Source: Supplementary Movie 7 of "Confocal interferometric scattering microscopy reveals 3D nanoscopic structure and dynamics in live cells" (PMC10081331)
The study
The authors adapt a commercial confocal laser scanning microscope to record interferometric scattering (C-iSCAT). Light scattered by cell structures interferes with light reflected at the cover glass, giving an image without labels. They test it on several structures in live cultured cells.

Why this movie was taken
It belongs to the part on the endoplasmic reticulum (ER), microtubules and vesicles at the thin periphery of live COS-7 cells (monkey kidney), where the authors raise the refractive index of the medium with iodixanol to reduce the cellular background. One grayscale panel, with no fluorescence channel. Grey level is background-corrected C-iSCAT contrast; it depends on the size, shape and refractive index of a structure and on its height, so a structure can look darker or brighter than its surroundings and change with axial position. The paper identifies the network in this field as ER tubules. Single focal plane with focus lock, 37 °C, about 1 frame per second, 149 frames; no clock is printed. Scale bar 1 µm.

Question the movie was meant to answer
Which structures can be followed without labels at the cell periphery, and how do they change and move relative to each other over time?

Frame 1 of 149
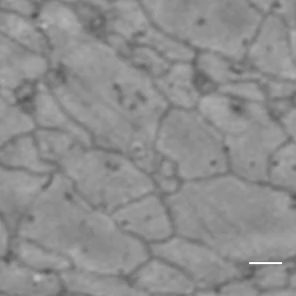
The thin edge of this COS-7 cell holds a continuous network of ER tubules, membrane tubes enclosing a single shared lumen. The tubules mostly meet at three-way junctions and enclose polygons of cytoplasm, from under 1 µm to about 4 µm across. In other work, reticulons and REEPs curve the membrane into tubes, atlastin fuses tubules into junctions, and motors or growing microtubule tips pull out new ones. Membrane tension tends to shorten tubules, so junctions slide and small polygons close. Imaging at about one frame per second should show this remodelling and whether vesicles move with the ER or independently of it.

At the start the network is well connected and spread flat enough for long stretches to lie in one focal plane. Large open polygons sit beside tight clusters of small ones, which are likely candidates for rearrangement. One junction in the upper centre is filled in as a dark triangle, probably a small ER sheet or a tubule cluster too dense to resolve. Compact bodies, probably vesicles or other small organelles, lie inside polygons and against tubules; one has a dark centre and pale ring, which could reflect its size or height. Faint straight lines in the large right-hand polygon may be microtubules, but without a label their identity remains a guess.

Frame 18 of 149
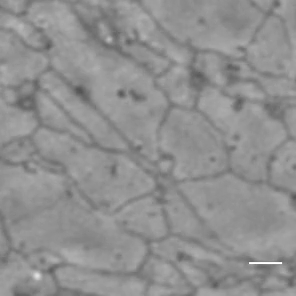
The ER gains a tubule across the large left-hand polygon, splitting it in two, but the organelle beside it did not visibly tow the whole length. A dense body at the polygon's left edge first makes a short trip out and back (frames 2–4). At frame 13 a strand about 2 µm long appears ahead of the body within one frame, before the body has moved far. The body then slides roughly 0.7 µm along this path by frame 15, with a tubule trailing back to its junction. The strand's lower end joins the neighbouring tubule, is free at frame 16 and attaches further along by frame 17, completing about 3.5 µm. Motile endosomes and lysosomes are known to pull ER tubules (PMC11494354), which fits the trailing part. The longer part was probably a fast tubule on a microtubule or one settling into focus.

A second strand shows first as a detached segment in the right-hand polygon at frame 17 and reaches the central node by frame 18, roughly along the faint lines seen earlier; this too could be growth or entry into focus. Beside that node, the lower of two tiny polygons looks filled in only at frames 17–18, too briefly to call it closed. Bodies inside the left polygon regroup locally, while others barely move, so motion is not shared across the cytoplasm.

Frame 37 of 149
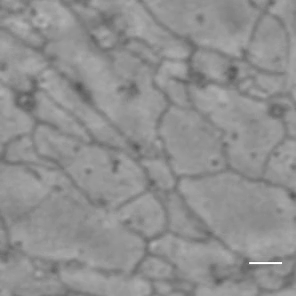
The ER is now resolving its crowded central node into separate junctions. The dense knot opens into tiny loops by about frame 21, and the small polygon above it collapses between frames 31 and 37, leaving one four-sided polygon about 1 µm across. Sliding junctions and membrane tension would explain this, although slight height changes could help tubules separate optically.

The tubule that grew into the right-hand polygon has become a stable strand connected at its far end by about frame 21. A neighbouring tubule joins it, and their junction then slides roughly 0.5 µm toward the node, shrinking the enclosed triangle as tension would predict.

The dark triangular patch loosens late: it shrinks after frame 31, and a short tubule projects from it by frame 37, consistent with a small sheet or tubule cluster unpacking. Meanwhile, the strand across the left polygon persists with its dense body nearly parked, so the organelle's movement has paused while the membrane connection remains.

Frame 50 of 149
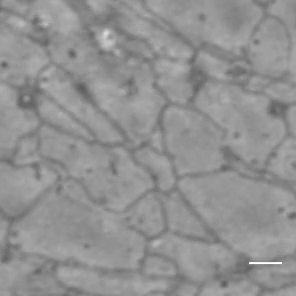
The ER keeps the long strand across the left polygon but re-anchors its lower end. By about frame 39 that end splits into two close lines, one reaching the neighbouring tubule. By frames 46–50 the strand meets that neighbour at a new junction, while the dense body upstream stays parked. Probably a side branch fused and membrane tension slid the junction, with the anchor outlasting organelle movement.

Elsewhere, a faint line at lower left becomes a straight, connected tubule by about frame 46, through growth or settling into focus. The short tubule projecting from the dark patch disappears, opening the small polygon beside it, so the patch's earlier loosening did not simply continue. Paired strands appear along two right-hand tubules, perhaps sharing a microtubule track.

One small body leaves a tubule at upper left and drifts roughly 0.5 µm into cytoplasm, independently of the ER. A nearby vesicle turns much brighter, possibly by changing height.

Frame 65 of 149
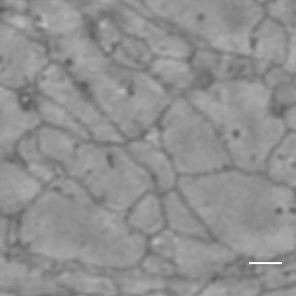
The ER shortens the tubule capping the large central polygon, so two junctions converge. By about frames 53–55 a tiny loop forms just above this tubule; it narrows through frame 60, and by frames 63–65 the polygon's flat top has become a pointed apex. Tension shortening the shared edge would explain this. The neighbouring dark patch goes from angular to compact and rounded, so membrane is probably being redistributed around this junction, though a height change is possible.

At the polygon's lower left, a tubule links clearly to the central node by frame 63, enclosing a small triangle. On its right, the paired strands resolve into a single tubule by about frame 60, so close pairing was temporary there. At the lower-left edge, two parallel tubules become distinct.

The dense body on the long strand stays parked while the network rearranges. The bright vesicle loses most of its brightness in place after frame 57, supporting a height change rather than lasting growth.

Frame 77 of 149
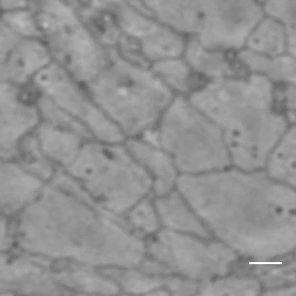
Organelle traffic is fastest at the upper right, where a compact, pale-centred ring enters along the tubules. It lies near the right edge by frame 68 and travels roughly 1.8 µm in about six seconds, with uneven steps, before stopping by frame 74 between two tubules, with a smaller ring below. This travel makes it a vesicle or other organelle rather than an ER loop, perhaps carried by motors on a microtubule beside the ER. As it enters, the small polygon beside the dark patch at the edge fills in, so the patch becomes a tall block; whether ER or passing organelles fill it is unclear.

Below the central node, a tiny loop collapses by about frame 73 and the tubule above it shifts sideways, narrowing the neighbouring polygon, as tension would predict. At lower left, a strand extends from a stationary body along a faint earlier line from about frame 66 and is over 1 µm long by frame 70, by growth on a microtubule or entry into focus.

At the lower node, a body turns from pale to dark in place over about frames 66–70, which points to a height change unless one body replaced another. A small body leaves the central polygon's right-hand tubule after frame 73 and settles about 0.35 µm from a stationary body, centre to centre. The body on the long strand remains parked, so much of the traffic is still local.

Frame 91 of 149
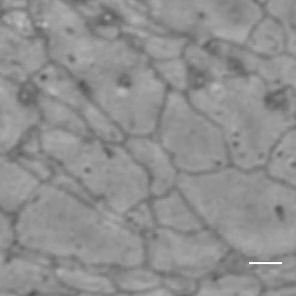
The ER partly reverses its earlier rearrangement at the top of the central polygon. The two upper junctions, about 0.3 µm apart at frame 84, separate to about 0.6 µm, mostly within one frame, as the left wall straightens between frames 84 and 85. The pale triangle at that polygon's lower left, already narrowing, then closes by about frame 89, leaving one three-way junction in place of three. The wall joins the two sites, so tension redistributed along it could explain why a loop closes at one end and an edge lengthens at the other; because most of the separation came first, closure of the triangle was not its trigger.

At upper right, the pale-centred ring sets off again and moves roughly 0.7 µm between frames 79 and 82, where a long tubule becomes distinct. The second run fits stop-and-go vesicle transport, perhaps on a microtubule beside or with the tubule.

In the right-hand polygon, one body joins its neighbour by frame 89, without local ER movement. The body on the long strand stays parked.

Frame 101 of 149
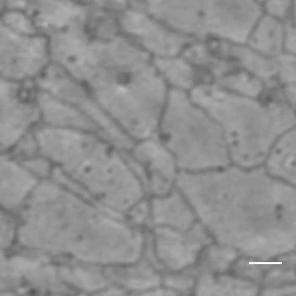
Organelle traffic now becomes fast, tracking the ER's layout. A dense body appears on the diagonal tubule below the central polygon by frame 93 and lies about 1.2 µm further up it at frame 96, then is lost. At frame 97 an elongated dense body sits on the tubule at the foot of the long strand, and at frame 98 one sits against the central polygon's left wall, about 1.1 µm further along connected tubules, and parks. The wall body could have come from either place. Either route implies about 1 µm/s or more, which favours motor transport on a microtubule over diffusion, if it is one organelle. As the first body passes up the diagonal, a three-way junction there slides roughly 0.4 µm the same way and stays there, so the organelle may have dragged it.

The ER also doubles a path: between frames 94 and 96 a second strand, nearly 2 µm long, becomes distinct beside the tubule curving down to the central node, starting near an elongated body in the polygon. It may be a new tubule or one entering focus.

Nearby, the dense patch at the diagonal's lower end opens into a small polygon by frame 98, and the single tubule descending from the lower node resolves into two. At upper right, a strand crosses from the dense cluster to a neighbouring body by frame 96 and persists. The long strand's body remains near its old position.

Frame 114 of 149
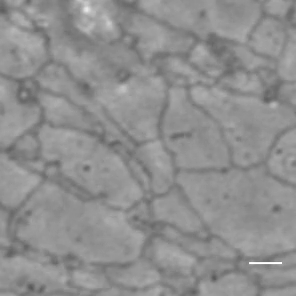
The ER bridges the polygon below the lower node as a dense tip advances into it. Between frames 109 and 112 the tip moves about 1.1 µm from the cluster at the diagonal's lower end toward the paired descending tubules, with two tubules trailing from it at frame 111. By frame 114 two strands span the gap and the descending pair appears as one. An organelle towing ER would fit, as would a hairpin of tubule led by motors; fusion with the descending tubules is likely but not resolved.

The dense organelle parked against the central polygon's left wall now separates from the ER. It proves elongated: it spreads into two lobes by frame 103, bends by frames 107–110, and by frame 112 is a straight rod about 0.6 µm long, lying free in the polygon. A gap shows near its far end at frame 113 and is gone at frame 114. The wall it leaves stays in place, so its contact with the ER was loose or temporary. A tubular endosome is plausible, as are two attached vesicles.

At upper right, the dark block opens into small polygons by frames 112–114, supporting a tubule cluster over a sheet. A strongly scattering patch builds up at upper left from about frame 105, possibly a thicker organelle or a membrane height change, obscuring the ER there.

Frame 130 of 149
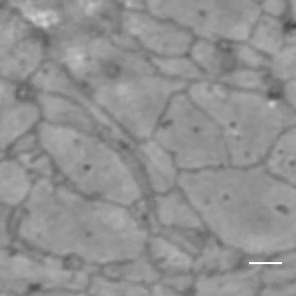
The ER swaps neighbours at the top of the central polygon. Its two upper junctions slide together by about frame 123, then part in another direction: from frame 124 the tubule arriving from upper left peels off the left wall, and a short new link joins the polygon's right corner to that tubule. The left corner is now only a bend, and the polygon no longer touches the small polygon above it. This resembles a T1 exchange, known in foams and in ER as a way for tension to shorten the network (PMC11494354).

The free rod probably divides. Its far end bends away at frames 115–116 and becomes a separate body by frame 117, about 0.35 µm from a rod shortened to about 0.4 µm. By frame 130 the rod lies beside the left wall and the two are about 0.9 µm apart. The piece comes off the rod's end, which argues against an unrelated vesicle entering focus; endosome fission and parting of two attached vesicles both fit.

On the curved path down to the central node, two parallel tubules give way to one broad, filled band at about frames 129–130. A small sheet or an elongated organelle slipping between them would fit. The upper-right block also becomes a smooth patch, which weakens the case for a tubule cluster. The scattering at upper left shifts outward, with clear tubules beside it. The long strand's body stays parked.

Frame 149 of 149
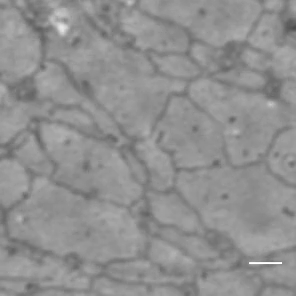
The ER re-routes a tubule at upper left while keeping the network connected. By frame 139 a short link joins the arched tubule from the dense left node to the tubule below, enclosing a small loop. This loop shrinks by frame 143 and is gone by frame 146, leaving the arch attached to the lower tubule instead of the node. Fusion followed by loss of the redundant branch under tension is the likely route.

At the top of the central polygon, the exchange of neighbours holds: the new link lengthens to about 0.5 µm by frame 149, as expected once junctions have swapped and tension pulls them apart.

The broad band beside the central node is two tubules again by frame 131, so it lasted only a second or two and a passing organelle or close pairing fits better than a sheet. At the left edge, paired tubules become one by about frame 143.

The diffuse scattering at upper left clears by frame 136, revealing mostly open cytoplasm bordered by tubules. The short rod turns to lie along the central polygon's left wall, possibly guided by a microtubule, while the long strand's body remains parked: organelles and ER still share paths only intermittently.

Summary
The ER at this COS-7 cell edge is a connected network of membrane tubules that keeps changing its connections. Extension and probable fusion add links, while tension is the likely force that slides junctions and closes loops. Between frames 13 and 17 (about 13–17 s) a new strand spanned the left polygon. About 2 µm of it appeared within one frame ahead of a dense body, which then slid along it; the strand and body stayed until frame 149. Another strand crossed the right-hand polygon by about frame 21, and a dense tip led tubules across the polygon below the lower node between frames 109 and 114. A small polygon beside the central node closed by frame 37, a triangle beside the central polygon by 89, and a loop at upper left opened and closed between 139 and 146. The central polygon persisted, but its upper junctions converged by frame 65, separated by 91, met again at about 123 and then exchanged neighbours, leaving a new link about 0.5 µm long at 149. Dense patches at upper right opened and refilled without revealing whether they are sheets or tubule clusters. Vesicle-like bodies mostly parked or shifted locally, apart from a pale-centred ring that travelled about 1.8 µm over frames 68–74 and probable fast transport around frames 93–98.

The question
The movie answers partly. ER tubules, junctions and compact bodies can be followed without labels for about 150 s: loop closure is clearest in frames 31–37 and 139–146, neighbour exchange in 120–126. Their relative movement is also visible. A dense tip and tubules advance together in frames 109–112, whereas the dense organelle leaves the ER in frames 103–112 while the wall stays in place, so coupling is intermittent. Microtubules are not settled: a labelled microtubule in a related recording by the same authors coincides with a faint dark line, which supports the faint straight lines here, but none can be identified with confidence. Organelle identities and some fusion or fission events also remain uncertain, because height can alter contrast: one body at the lower node turned from pale to dark in place over frames 66–70, most simply by changing height.

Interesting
1. One body inside the large upper-right polygon stays within about 0.2 µm of its median position through all 149 frames, away from visible tubules, and another in the left polygon is as confined from frame 60 on. They may be held at the plasma membrane. Three labelled clathrin spots in one frame of the authors' clathrin recording all coincide with similar compact dark bodies, so clathrin structures are a candidate. Confidence is high for the confinement, low for the identity. Test with clathrin and endosome markers, TIRF and actin or microtubule disruption.

2. The central polygon's upper edge shortened, lengthened, then shortened again and swapped neighbours, like a T1 exchange in a foam; a tension-driven ER model predicts such swaps (PMC11494354). Confidence is moderate to high for the exchange, low for the cause. Laser-cut one neighbouring tubule and measure junction recoil, or repeat with altered atlastin or reticulon levels.

3. A three-way junction slid about 0.4 µm as a dense organelle passed (frames 93–96) and stayed displaced. The organelle may drag ER through brief contact or share its motor track. Confidence is low: this is one event, and whether this organelle is the one parked by frame 98 is uncertain. Test with faster imaging, labelled ER, late endosomes and microtubules, and depletion of ER–endosome tethers such as protrudin.

